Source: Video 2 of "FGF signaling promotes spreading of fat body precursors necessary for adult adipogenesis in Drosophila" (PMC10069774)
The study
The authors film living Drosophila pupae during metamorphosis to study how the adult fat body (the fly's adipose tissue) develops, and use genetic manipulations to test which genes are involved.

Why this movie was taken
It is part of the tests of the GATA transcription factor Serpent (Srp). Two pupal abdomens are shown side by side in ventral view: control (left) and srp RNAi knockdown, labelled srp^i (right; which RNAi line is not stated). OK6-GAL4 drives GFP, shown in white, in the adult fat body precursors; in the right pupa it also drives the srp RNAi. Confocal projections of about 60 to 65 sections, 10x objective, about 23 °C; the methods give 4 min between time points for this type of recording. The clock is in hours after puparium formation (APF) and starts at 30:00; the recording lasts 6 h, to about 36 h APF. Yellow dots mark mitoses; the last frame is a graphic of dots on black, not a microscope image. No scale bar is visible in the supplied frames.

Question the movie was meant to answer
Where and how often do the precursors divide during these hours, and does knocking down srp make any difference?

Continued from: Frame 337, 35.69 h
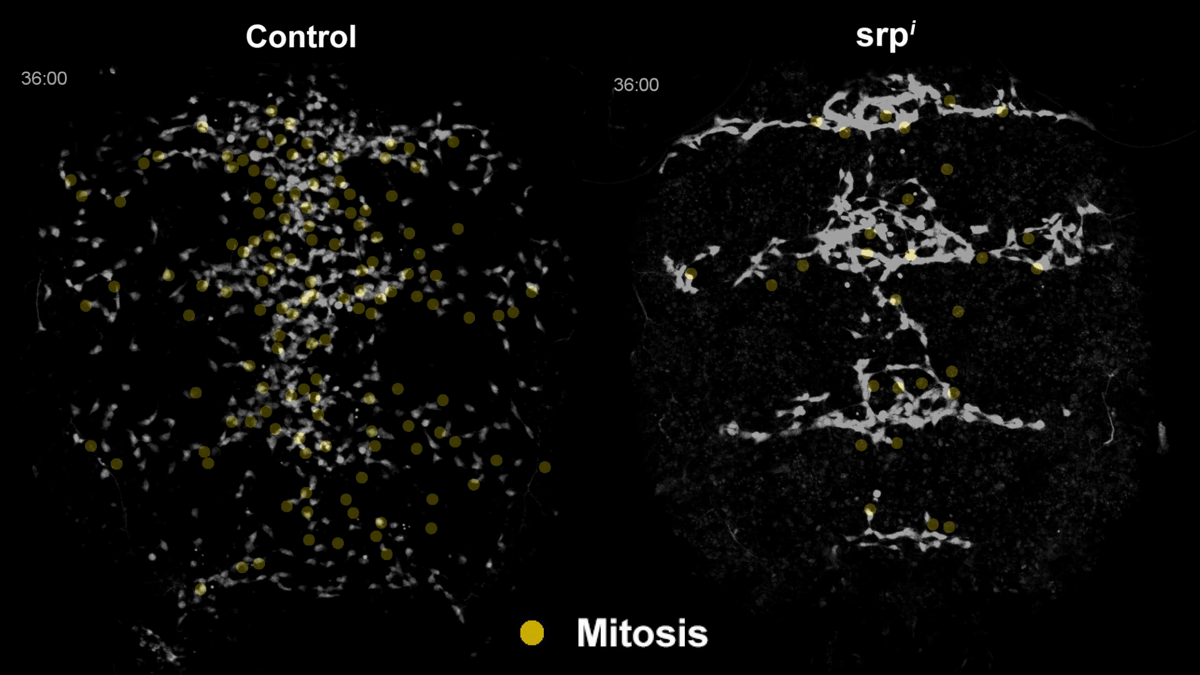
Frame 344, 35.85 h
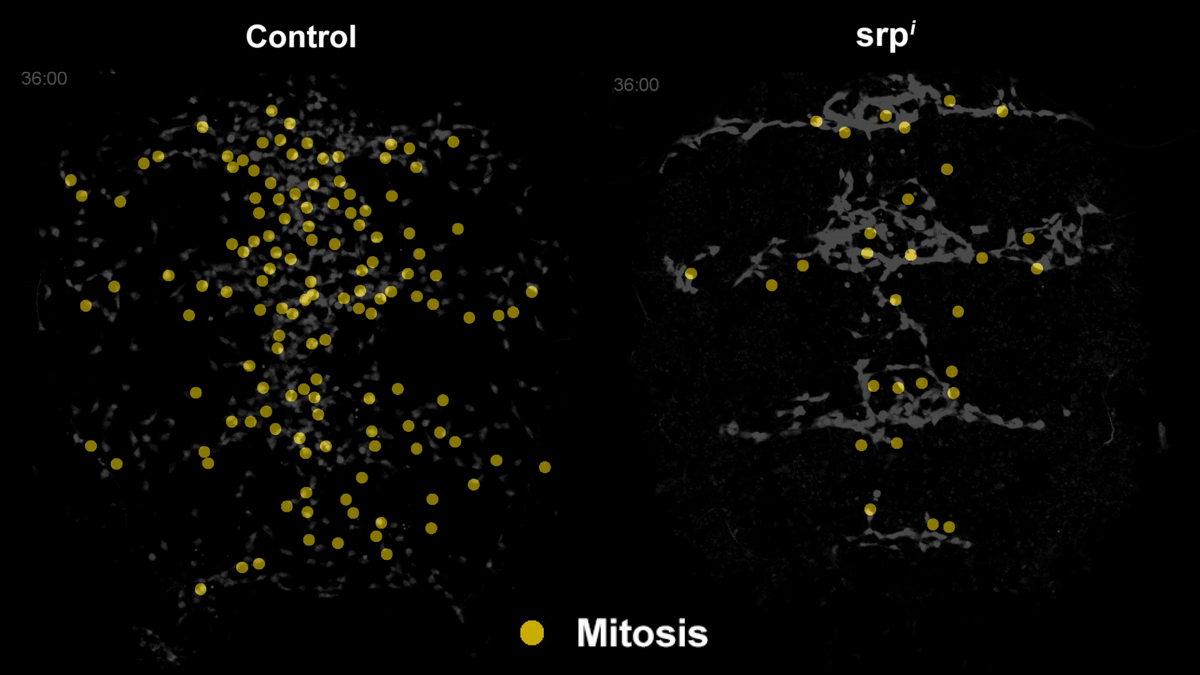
The tissue itself does not change here: the clock holds at 36:00 and every cell keeps its shape while the GFP display fades, so the new information is where mitoses occurred over the six hours.

Srp-knockdown precursors divided about 29 times, against well over 100 in control. Their divisions occurred at every level, including three near the far-posterior group, so no surviving group was wholly arrested. The outer stretches of the anterior and posterior arms carry no marks, whereas the band's outer groups do. The unmarked arms therefore probably lengthened by migration and stretching of existing cells, with little local division to supply followers, although they existed only for the last two to three hours and held few cells.

Control precursors divided most densely along the midline, with scattered divisions well out on the flanks, which fits a proliferating central pool feeding cells that can still divide as they disperse. Cell number still confounds the comparison, but by a rough count of GFP peaks the knockdown has a little under half as many cells as control, a smaller gap than that in mitoses. A lower division rate per cell is therefore likely, though not proven.

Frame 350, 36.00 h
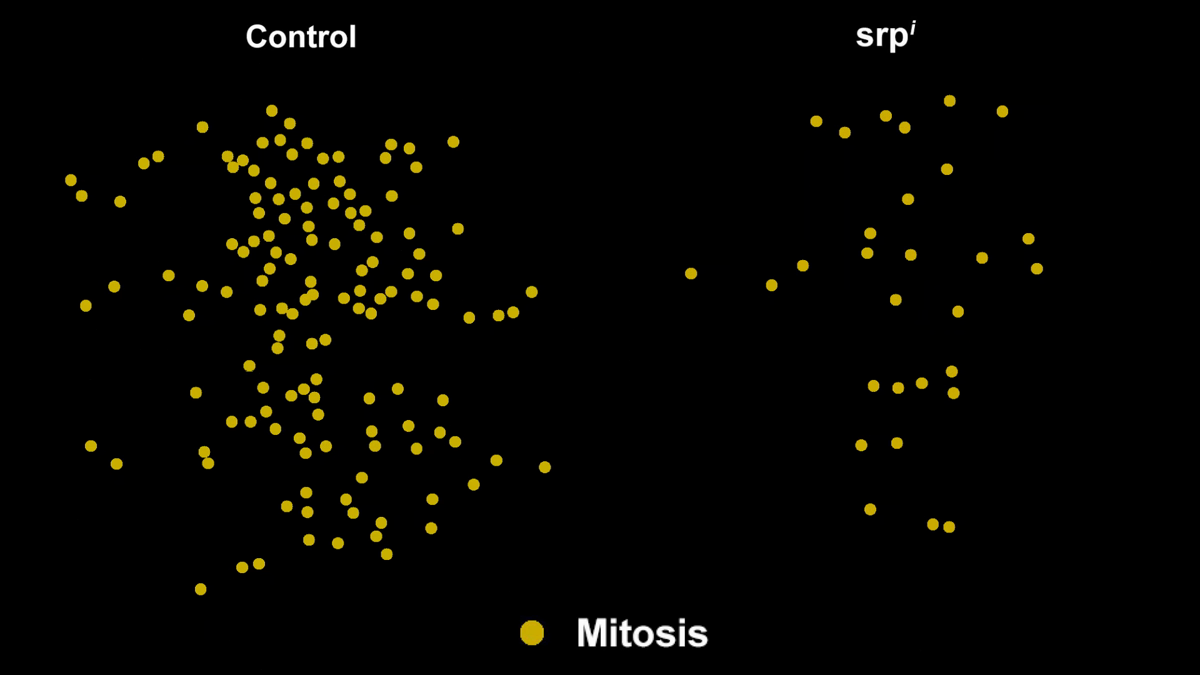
Precursors show no new behaviour here: the clock stays at 36:00, the GFP display fades out, and only the six-hour record of mitoses remains.

That record gives roughly 132 control divisions against 29 after Serpent knockdown, about 4.5-fold fewer. Control divisions crowd along the midline, and the outer ones fall mostly at three levels with a few more near the tail, matching the lateral routes, so precursors multiply along the paths they migrate through. Knockdown divisions keep a sparse version of this pattern, at three main levels plus the far-posterior group, which suggests that positional cues largely survive while population growth falls behind.

Because the RNAi is driven in the precursors themselves, Serpent probably acts there to build up their number. The shortage already present at 30 h could be self-reinforcing, since fewer cells yield fewer daughters to spread. Yet the knockdown has only about half as many cells or slightly fewer, so each cell probably also divides less often. Crowded, overexposed clumps make that count uncertain and could hide mitoses, and a single pupa per genotype cannot show how much animals vary.

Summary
Adult fat body precursors build new adipose tissue by dividing while they migrate beneath the abdominal epidermis. At 30:00, control cells form a broad ventral mesh. From about 31:00 to 33:00 they gather toward the midline, fastest around 32:00, and the central half of their GFP area narrows from about 215 to 85 µm. From about 33:30 the direction reverses: cells spread outward along roughly three segment-like levels, joined by a fourth near the tail, while a dense midline pool remains.

After srp knockdown, precursors are already scarce at 30:00, so the defect began earlier. They still perform both steps. Inward movement is under way from the start, the two anterolateral clumps meet at the midline by about 31:52, and arms extend outward at similar levels from about 34:00. Their net outward speed, near 30 µm per hour late in the recording, is close to control. They travel as cords and rings that repeatedly break and rejoin, leaving the flanks largely empty. Migration and positional cues therefore largely survive. Serpent probably acts within these cells to build up their number, although fewer early immigrants, poor survival, or altered adhesion could contribute.

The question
Partly answered. The final graphic pools mitoses over the six hours: 132 in control and 29 after knockdown, about 4.5-fold fewer. Control divisions concentrate along the midline, with others along lateral routes and toward the tail. Knockdown divisions keep a sparse version of this pattern. Individual divisions are also visible as cells that round up, then split: in control near the tail (32:08) and far out on the middle route (34:32 to 34:36), in knockdown behind the band (30:08), far posteriorly (32:36) and on the band's arms (33:48, 34:28). Serpent knockdown thus coincides with far fewer divisions but does not abolish them.

Knockdown starts with fewer cells, which explains part of the difference. Rough counts of GFP peaks put the cell shortage at about 2.3-fold, smaller than the shortage of mitoses, so a lower division rate per cell is likely but not proven, because crowded, overexposed clumps cannot be counted well and could hide mitoses. The dots carry no times, so changes in rate remain uncertain, and one pupa per genotype shows no animal-to-animal variation.

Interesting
1. Precursors draw toward the midline before spreading laterally, in both genotypes, and knockdown cells start earlier (30:00 against about 31:00). This looks like a Serpent-independent gathering step. I am sure of the inward movement, less of its cause, since tissue movement could carry cells. Track precursors alongside labelled epidermis.

2. Knockdown cells stay joined in cords and rings, while control cells mostly disperse singly (35:28), yet both move outward at similar speed. Stronger adhesion, weaker mutual repulsion or simple sparsity could explain this. The difference is clear, but brighter display may exaggerate links. Reduce control cell number without touching srp, image membranes at matched gain, and laser-cut cords to test tension.

3. Migrating cells divide en route: control cells split far out on the flanks, and knockdown cells split on the band's arms, yet the outer anterior and posterior arms carry no dots. Local cues may permit division, or chance and the arms' short existence may explain the gaps. I am confident of the first part. Track nuclei with a cell-cycle reporter, counting mitoses per cell-hour by position.

